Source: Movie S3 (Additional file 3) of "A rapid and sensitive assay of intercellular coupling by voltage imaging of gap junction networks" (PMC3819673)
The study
The authors use organotypic cultures of cochlea from 5-day-old (P5) mice to study electrical coupling through gap junctions between non-sensory cells. They stimulate one cell through a patch pipette and image a voltage-sensitive dye across the culture.

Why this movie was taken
It is an example of the classical alternative, microinjection of a fluorescent tracer. The culture is wild type. A patch pipette (dark outline entering from the right) delivers Lucifer Yellow, 225 µM in the intracellular solution, to one non-sensory cell of the lesser epithelial ridge. The pipette has the same physical characteristics as those used for the voltage stimulation. Single panel; the colours appear to be a false-colour scale of dye fluorescence over a blue-tinted view of the tissue, but the paper gives no colour key. Frame number and clock are printed: -93.3 s at frame 1 to 2875.3 s at frame 987, about 3 s per frame. What time zero marks is not stated. Scale bar 25 µm.

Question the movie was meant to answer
Where does the dye go after delivery to one cell, how far, and on what time scale?

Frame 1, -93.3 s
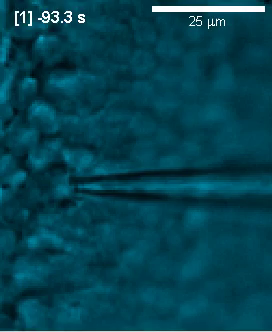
The lesser epithelial ridge is the sheet of non-sensory cells on the outer side of the developing organ of Corti. In the postnatal mouse cochlea, other work shows that these cells are joined by gap junctions built mainly of connexin 26 and connexin 30. Ions, second messengers such as IP3, and metabolites can pass through them from cytoplasm to cytoplasm, so the epithelium behaves as a network, and mutations in these connexins cause deafness.

The experiment will load one cell with Lucifer Yellow, a small tracer of roughly 450 Da carrying two negative charges. It crosses intact membranes poorly, so dye appearing inside neighbours would point to passage through junctional channels. How far and how fast it goes will depend on channel permeability, cell volume, supply from the pipette, and how many onward routes each cell offers.

For now the network appears unloaded. The pipette tip rests against a cell where distinct, rounded cell profiles give way to a smoother sheet, and neither this cell nor its neighbours stands out with tracer signal. The cell is therefore probably still sealed off from the pipette solution by its membrane, although the image cannot show whether a tight seal has formed. This frame is the baseline for judging later spread.

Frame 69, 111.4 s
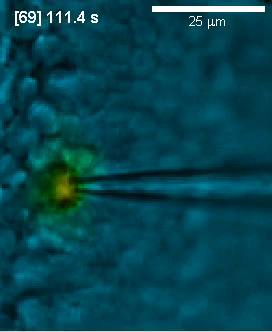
The patched cell has been opened to the pipette and is filling with Lucifer Yellow, which is now entering its neighbours. The cell at the tip is still unlabelled at about -21 s, faintly loaded by 9 s and strongly loaded by 39 s, so time zero probably marks rupture of the membrane patch. It keeps gaining dye, so supply still exceeds loss.

Adjacent cells become detectable between about 39 and 75 s. By 111 s dye reaches roughly 15 µm, strongest in neighbours on one flank and weaker on the other, along the border between the rounded cells and the smoother sheet. Dye this small should cross one cell's cytoplasm in about a second, so the delay probably reflects slow entry through the tip and restricted passage through junctional channels.

Scattered light from the bright cell may account for the tightest halo, but not easily for distinct, unequally labelled neighbours. The absence of a dye cloud before loading argues against a steady leak outside the cells.

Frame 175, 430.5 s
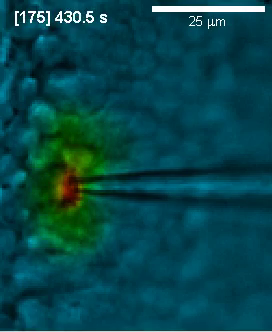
Lucifer Yellow is both loading the first neighbours and spreading on through the network. Between 111 and 431 s the area holding at least faint label (a tenth of the display range) nearly triples, and its edge along the border moves from about 11 to 19-20 µm on the favoured flank and from about 7 to 14-15 µm on the other. The smoother sheet joins in early: cells about 10 µm from the source already carry dye near 111 s, those about 14 µm away become detectable near 150 s, and those about 20 µm away near 400 s.

The patched cell itself keeps rising, so the pipette still delivers more dye than the junctions drain. The steep drop at its edge fits junctional passage as a major bottleneck, with the signal falling further as dye is shared among more cells. In expression systems, connexin 30 channels pass Lucifer Yellow much less well than connexin 26 channels [PMC11415307], which may contribute.

Several rounded cells beside the patch remain weakly labelled, and faint label ends only about 9-10 µm away on that side. These cells may be weakly coupled, though differences in depth or thickness could also explain it.

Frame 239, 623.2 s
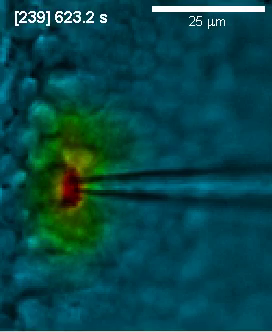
The coupled cells keep loading while dye advances more slowly into new territory. From 431 to 623 s the nearest neighbours on both flanks each gain about 12% of the display range, and the next cell on the favoured flank rises just as much. On the opposite flank, dye gain is clearest in the part next to the patched cell. Levels still fall with distance from the source, as expected if each cell must fill before it can pass much dye onward.

Clear label (a quarter of the display range) now ends about 18 µm away on the favoured flank. It moves from about 11 to 13-14 µm on the other flank and from about 12 to 13 µm in the sheet. A cell about 21 µm along the favoured flank doubles its faint signal, and the first trace appears about 22 µm out on the other side, so dye is reaching more distant cells, though out-of-focus light could contribute.

The patched cell reaches the top of the display by now, so its apparent plateau says nothing about whether pipette supply balances junctional loss. Neighbours are still gaining, so the network has not reached steady state.

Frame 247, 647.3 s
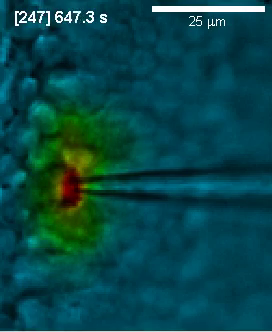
The coupled network is still filling, too gradually for the eye to catch over 24 s. Cells on both flanks and in the nearer sheet rise together by about 1% of the display range, close to the pace of the preceding minutes, while the patched cell stays at the top of the display. The ranking of cells does not change.

Lucifer Yellow could mix through one cell's cytoplasm many times over in this interval, yet the steep fall from the patched cell to its neighbours persists, as does another about 17-19 µm out on the favoured flank. That supports the junctions, rather than the cytoplasm, as the main resistance to spread. Because cells at many distances rise together, dye is still flowing down these steps, with each cell taking in more than it passes on.

This is therefore continued filling and not a plateau, although the saturated display hides any further gain in the patched cell.

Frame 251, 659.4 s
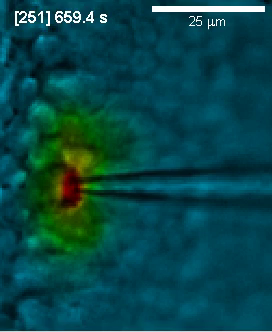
The coupled network shows no distinct event over these 12 s. The patched cell, its brighter neighbour, the next cell along the border and the weakly loaded smoother sheet keep the same ranking, and no new cell becomes clearly labelled.

This is what steady slow filling predicts. At the recent pace of about 5% of the display range per 100 s in the nearest neighbours, 12 s should add less than 1%, hardly more than the display can resolve. Filling is well below its initial pace, as expected when differences between adjacent cells shrink and dye is shared among more cytoplasm, but it has not stopped.

The steady pattern also suggests that the pipette still has access to the cell and that its membrane is intact: a large leak or reseal would probably lower the patched cell and then its nearest neighbours. The neighbours have not dimmed, which is the more useful sign because the patched cell is at the top of the display and could hide a modest fall.

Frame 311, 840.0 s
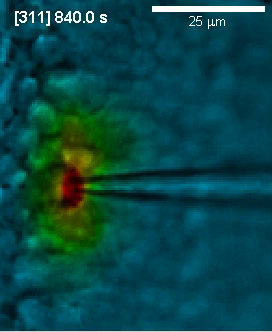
The coupled network is filling on all coupled sides at once. Over these 180 s the nearest neighbour on the opposite flank gains about 9% of the display range, the nearest on the favoured flank about 7%, and the sheet beside it about 7%. Rounded cells on the far side gain at most about 3%, apart from one bordering the favoured flank. Clear label extends to about 19 µm on the favoured flank and to about 14-16 µm on the opposite flank and in the sheet.

More distant cells are loading too: cells about 21-22 µm out along both flanks rise by about 4%, and the faintly labelled area grows by about 15%. Some of this could be out-of-focus light from brighter cells.

The zone at the top of the display widens along the border and toward the pipette, but not toward the rounded cells. It may be dye gain in the patched cell's own margins or in the adjoining edges of its neighbours, so pipette supply still exceeds what the network has absorbed. Steep falls between the patched cell and its neighbours persist, which still fits slow passage through the junctions.

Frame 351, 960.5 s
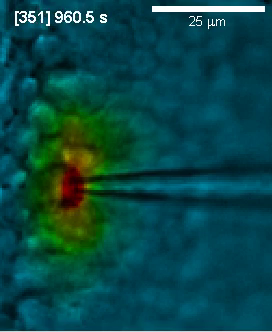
The network is still filling, now about equally on both flanks. Over these 120 s the nearest and next cells on each flank gain about 4-6% of the display range, and the sheet beside the favoured flank about 3%. The changes build up gradually, with no sudden step.

A cell with fewer open junctional channels, or more cytoplasm to fill, takes longer to approach its final level. The opposite flank started weaker and is now rising at least as fast as the favoured one, so early differences need not mean equally large differences at steady state. The movie cannot separate channel number from cell volume.

Dye also keeps advancing. Faint label moves from about 18-19 to 21-22 µm on the opposite flank and reaches about 24 µm on the favoured one, while toward the rounded cells it stays near 10 µm. The pipette is therefore probably still replacing dye lost through the junctions, although the patched cell itself is at the top of the display and cannot show this directly.

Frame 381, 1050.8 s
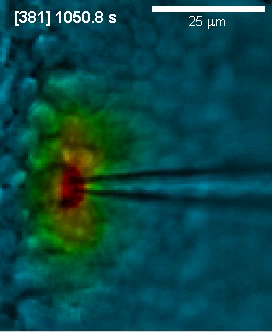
The coupled network keeps filling at a somewhat lower pace. Over these 90 s the nearest and next cells on both flanks and the sheet each gain about 2-3% of the display range, and the faintly labelled area grows by about 6%. Rounded cells on the far side gain less, and the steep falls between some cells remain.

The reach of the dye is now informative. Between 111 and 1051 s, the edge of faint label, taken at the same level both times, has moved from about 11 to 24-25 µm on the favoured flank, 7 to 22 µm on the opposite flank and 9 to 21-22 µm into the sheet. Simple diffusion from a steady source would roughly triple the distance over this ninefold longer time, and the observed two- to threefold advance comes close. Averaged over several cells, dye thus spreads much as if it diffused slowly through the sheet, with dilution and bleaching probably contributing to the shortfall.

Toward the rounded cells the same edge has moved only from about 8 to 10-11 µm. That side behaves more like a barrier, by weak coupling or by a change in tissue depth. Elsewhere, cells beyond the visible edge may hold undetected dye.

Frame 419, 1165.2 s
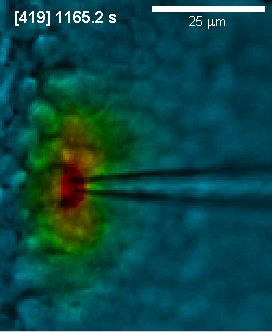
The coupled network is still loading throughout. Over these 114 s the nearest and next cells on the favoured flank gain about 4-5% of the display range, those on the opposite flank about 2-3%, and the sheet beside the favoured flank about 2%. Rounded cells gain 1-2% at most. Faint label reaches about 25 µm on the favoured flank and 22-23 µm on the other, and the first trace is now appearing in the sheet and along the border nearly 30 µm away.

For cells at all these distances to rise together, dye entry must still exceed onward passage plus any bleaching or leak, so none of them has reached steady state. The patched cell cannot load far above the 225 µM in the pipette, so if it is near that ceiling, each rise in a neighbour shrinks the difference driving dye across their junction. That would explain the gradual slowing without any closure of channels. Scattered light from the patched cell could add to the gain right at the shared edges and to the faintest distant signal.

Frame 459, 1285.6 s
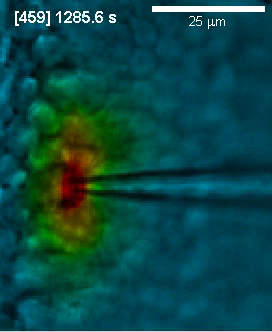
The coupled network is filling slowly and has not become steady. Over these 120 s the opposite flank gains about 4% of the display range, the favoured flank 2-3%, and the sheet and the cells 21-22 µm out about 2%. The faintly labelled area grows by about 6%, and its edge along the border reaches about 24-26 µm on the two flanks. The ranking of cells stays the same.

Neither neighbour dims, which argues against uncoupling: had their junctions with the patched cell closed, they would probably have lost dye to onward cells and bleaching without replacement. Continued gains at every distance instead show that supply still exceeds these losses.

After about 21 minutes, strong label is confined to cells close to the source, but weaker label continues to move outward. Cells farther out need not be uncoupled. Small ions pass connexin channels more readily than Lucifer Yellow, so electrical coupling could extend well beyond the visible dye, though this movie cannot test that.

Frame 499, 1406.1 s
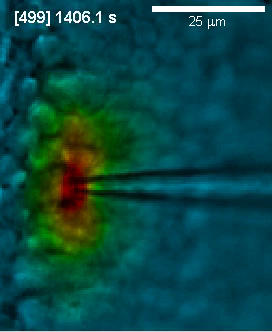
The network is still filling, now most on the later-loading flank. Over these 120 s the neighbours there gain about 3-4% of the display range and the zone at the top of the display extends toward them by no more than about 1 µm. The change is gradual, as expected for continued junctional passage, although scattered light from the patched cell could contribute at this shared edge. The favoured flank and nearer sheet gain only 1-2%, so the two flanks are converging, and the rounded cells rise about as little.

Clear label ends about 20-21 µm away on the favoured flank and 16-17 µm on the other. Faint label continues to about 25-27 µm along the border and about 24 µm into the sheet. Because this outer signal has risen gradually from nothing since the dye was loaded, starting later at greater distance, fixed tissue background cannot explain it. Out-of-focus light could still add to it, but the ordered delay supports dye in more distant coupled cells.

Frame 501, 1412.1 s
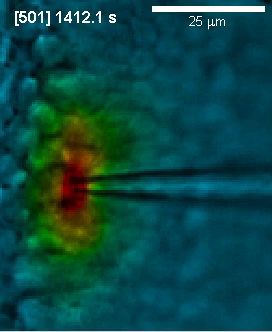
The coupled network shows no distinct event over these 6 s. The patched cell, both flanking neighbours and the smoother sheet keep their ranking and the gradient between them. The faint signal just beyond the later-loading flank looks marginally stronger, but the difference is too small to count as dye gain over so short an interval.

This is what slow junctional filling predicts. Recent gains of a few percent of the display range have needed about two minutes to build up, so 6 s should add only a trace to any cell, even with dye still crossing the junctions. No neighbour drops and no cloud of dye appears around the patched cell, so there is no sign of membrane rupture or of lost pipette access, although the patched cell is at the top of the display and could hide a small fall.

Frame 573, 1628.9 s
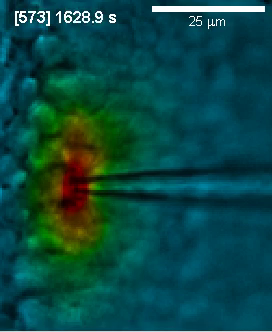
The network is still taking up dye, with the strongest gains in the sheet nearest the favoured flank and in the later-loading flank. Over these 217 s these cells rise by about 3-5% of the display range and the nearest favoured neighbour by about 4%, while the favoured cells farther along gain only 1-2%. Sheet cells probably receive dye mainly through already loaded neighbours, so they should fill late and slowly. Scattered or out-of-focus light from those neighbours could add to the faintest part.

Dye also continues outward: the faintly labelled area grows by about 7%, and its edge along the border reaches about 26-28 µm on the two flanks. The zone at the top of the display widens slightly toward the pipette and along the border, but not toward the rounded cells. A uniform shift of the tissue should have moved that far edge too, so dye gain is the likelier cause, although the tissue outline is a fixed image laid under the signal and cannot itself exclude movement.

Pipette supply therefore probably still exceeds what the inner cells lose. The rounded cells barely change, and the falls between some adjacent cells persist, as expected if junctions limit spread.

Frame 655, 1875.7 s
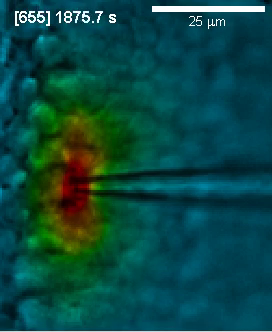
The favoured flank has stopped gaining, while the opposite flank and the outer cells still fill. Over these 247 s the favoured neighbours change by 1% of the display range or less. The opposite flank rises by 2-3%, its clear label advances from about 17 to 18 µm, and cells 21-30 µm out along the border and in the sheet gain 1-2%. The faintly labelled area grows by about 6%. The patched cell is at the top of the display, so its level is hidden.

The two nearest neighbours now look similarly loaded apart from the favoured one's edge against the patched cell. This supports the idea that the other flank started later and caught up, so early brightness mainly reflected filling rate.

In a closed cluster without losses, stalled filling should leave cells nearly equal, yet label still falls outward. The lasting gradient suggests a sink, most simply onward passage into the cells that are visibly still gaining, with bleaching or leak contributing. Inner cells that hold level while outer ones fill are probably passing on nearly all they receive. Nothing yet indicates junction closure.

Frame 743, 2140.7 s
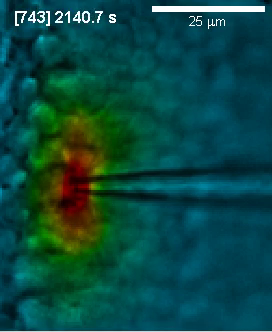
The two flanks now diverge: the opposite flank still gains slightly, while the favoured flank has begun to fade. Over these 265 s the nearest opposite neighbour rises by about 2% of the display range and cells about 20-30 µm out along that flank and in the sheet by 1% or so. Cells on the favoured flank lose about 1-2%. That is small, but it covers several adjoining cells and reverses their earlier gain.

Cells near the source can stop rising while the network as a whole is still filling. In a sheet, each ring outward contains more cells, so a constant trickle of dye raises each distant cell very little, and the faintly labelled edge now lies about 28-29 µm along the border.

A fall, unlike a plateau, means that losses now exceed delivery. Less dye entering from the pipette, narrower junctions toward that flank, bleaching, or a slight focus change could each do this. The fast-loading flank should also follow a falling source soonest. The patched cell is at the top of the display and could hide such a fall.

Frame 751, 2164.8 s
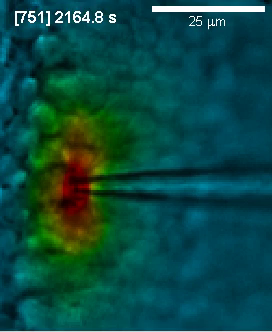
The coupled network did not change visibly over these 24 s. The patched cell, its two similarly loaded neighbours and the fainter smoother sheet keep their levels, and clear label ends about 22 µm along the favoured flank and 19 µm along the other. Small differences in the sheet beside the pipette are no larger than flicker. Recent gains and losses have needed minutes to show, so this interval cannot tell whether the slight fading of the favoured flank continues.

The pipette lumen offers a caution about reading concentrations. It should hold 225 µM dye, yet beyond the tip it looks much dimmer than the patched cell, and it showed no signal before loading. The cell is unlikely to have concentrated the dye that far. More probably, the display removes signal present before loading, or the shaft lies out of focus. Brightness can therefore rank the tissue cells roughly, but cannot show how close the patched cell is to the pipette concentration.

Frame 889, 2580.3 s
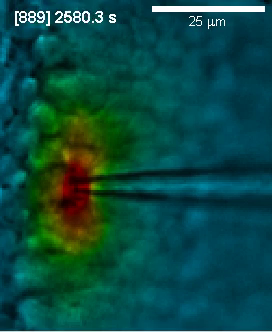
The favoured flank is losing dye while the opposite flank and the far periphery are not. Over these 416 s the nearest, next and third cells on the favoured flank fade by about 3-5% of the display range, and the sheet beside them by about 3%. The nearest opposite neighbour gains about 2%, and cells roughly 29 µm out rise by about 1%. The network is therefore not in a steady state: its fast-loading side has passed its peak.

The loss spans several adjoining cells and builds gradually. A lamp or bleaching effect common to the whole tissue should have lowered both flanks, so something more local is involved.

One possibility is that the pipette tip is slowly clogging. The fast-loading flank should follow a falling source first, while slower cells still catch up and outer cells fill from the inner ones. The other is that the junctions between the patched cell and this flank are passing less dye, as long whole-cell recording can wash out cytoplasmic factors and make junctions run down. The patched cell is pinned at the top of the display, so the movie cannot choose between them. A local focus change could also contribute.

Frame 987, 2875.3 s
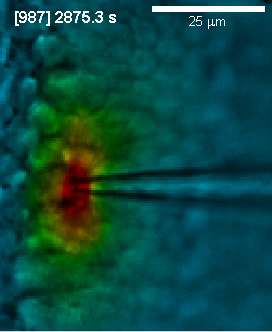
The inner network ends the recording slowly losing dye, about 48 minutes after the cell was opened. Over these 295 s the favoured flank fades by a further 2-3% of the display range, and the opposite flank, which had still been holding, now loses about 2-3% too. The zone at the top of the display stops growing. The faintest label still gains about 1% nearly 30 µm along the favoured flank.

The order fits a falling supply from the pipette, with the faster-coupled side responding first and the slower side later, while dye already inside keeps moving outward. Declining coupling, bleaching or focus change remain possible, and the saturated patched cell cannot decide.

Across the whole movie, dye appeared in neighbours within about 30-65 s and filled them over 20-30 minutes. Clear label reached about 20-22 µm along the border, and faint label about 30 µm, near the edge of the view. The tissue is therefore coupled over several cells, but Lucifer Yellow takes tens of minutes to show it, and dilution hides the rest. Because this tracer is larger than the small ions that carry current and is negatively charged, its reach cannot define the limit of electrical coupling, so a faster, voltage-based measurement would be useful here.

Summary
Non-sensory cells of the lesser epithelial ridge share small molecules through gap junctions, in other work mainly of connexins 26 and 30; dye coupling there is lost without connexin 26, which also lowers connexin 30 [PMC3158073]. The patched cell shows no tracer at -3 s, loads from about 3 s, and passes Lucifer Yellow to neighbours by about 30-65 s. Dye then spreads along the border between the rounded cells and the smooth sheet, and into the sheet. One flank leads and the other catches up by about 1876 s. Steep falls between some cells, seen most clearly early on, fit junctions that resist dye more than cytoplasm does.

The network never settles. Filling slows but continues at all distances until about 1600 s. The favoured flank peaks near 1750-1850 s and then slowly fades, by about 8-10% of the display range by 2875 s. The opposite flank keeps rising until about 2600 s before it slips too, while the faintest outer cells still gain.

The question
The movie answers this largely. Dye enters adjacent cells within about 30-65 s and loads them over 20-30 minutes. Faint label (a tenth of the display range) reaches about 11 µm on the favoured flank at 111 s, 21 µm at 659 s, 26-27 µm at 1406 s and about 30 µm on both flanks at 2875 s; in the sheet it reaches 26-27 µm. Clear label (a quarter) ends at 19-22 µm. Taken at one level, the edge advances two- to threefold between 111 and 1051 s, close to slow diffusion. Toward the rounded cells it stops near 10 µm. The ordered delays support junctional passage, although no blocker or connexin-deficient control is shown. The final limit is not clear: the weakest signal nears the edge of the view, scattered light could add to it, and the display is uncalibrated and saturated in the patched cell from about 620 s, so permeability cannot be estimated. In other preparations, with 1 mM dye in the pipette, Lucifer Yellow reached many outer sulcus and Claudius cells within minutes [PMC2605248].

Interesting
1. Some rounded cells only about 11 µm from the source remain near baseline at 2875 s, while a border cell 21 µm away is clearly labelled. Hair cells lack gap junctions with supporting cells [PMC4452565], so the rounded cells may include hair cells, a weakly coupled type, or cells at another depth. High confidence in the pattern, low in the cause. Test: inject a rounded cell, then stain for connexins and cell-type markers in 3D.

2. The later flank reaches a level similar to the early one, so the flanks may differ in channel number or cell volume more than in final loading. Moderate confidence, as the scale is not calibrated. Test: calibrated imaging, volume reconstruction and dual-patch conductance.

3. The favoured flank fades from about 1850 s while the opposite flank still gains. A clogging pipette could do this if the faster-coupled side follows the source first; a local loss of coupling could too. A uniform shift of the tissue with overall dimming explains only part of it, but local focus change is not excluded because the tissue outline is a fixed image. High confidence in the fading, low in the cause. Test: record access resistance and junctional conductance during injection, with an unsaturated display.

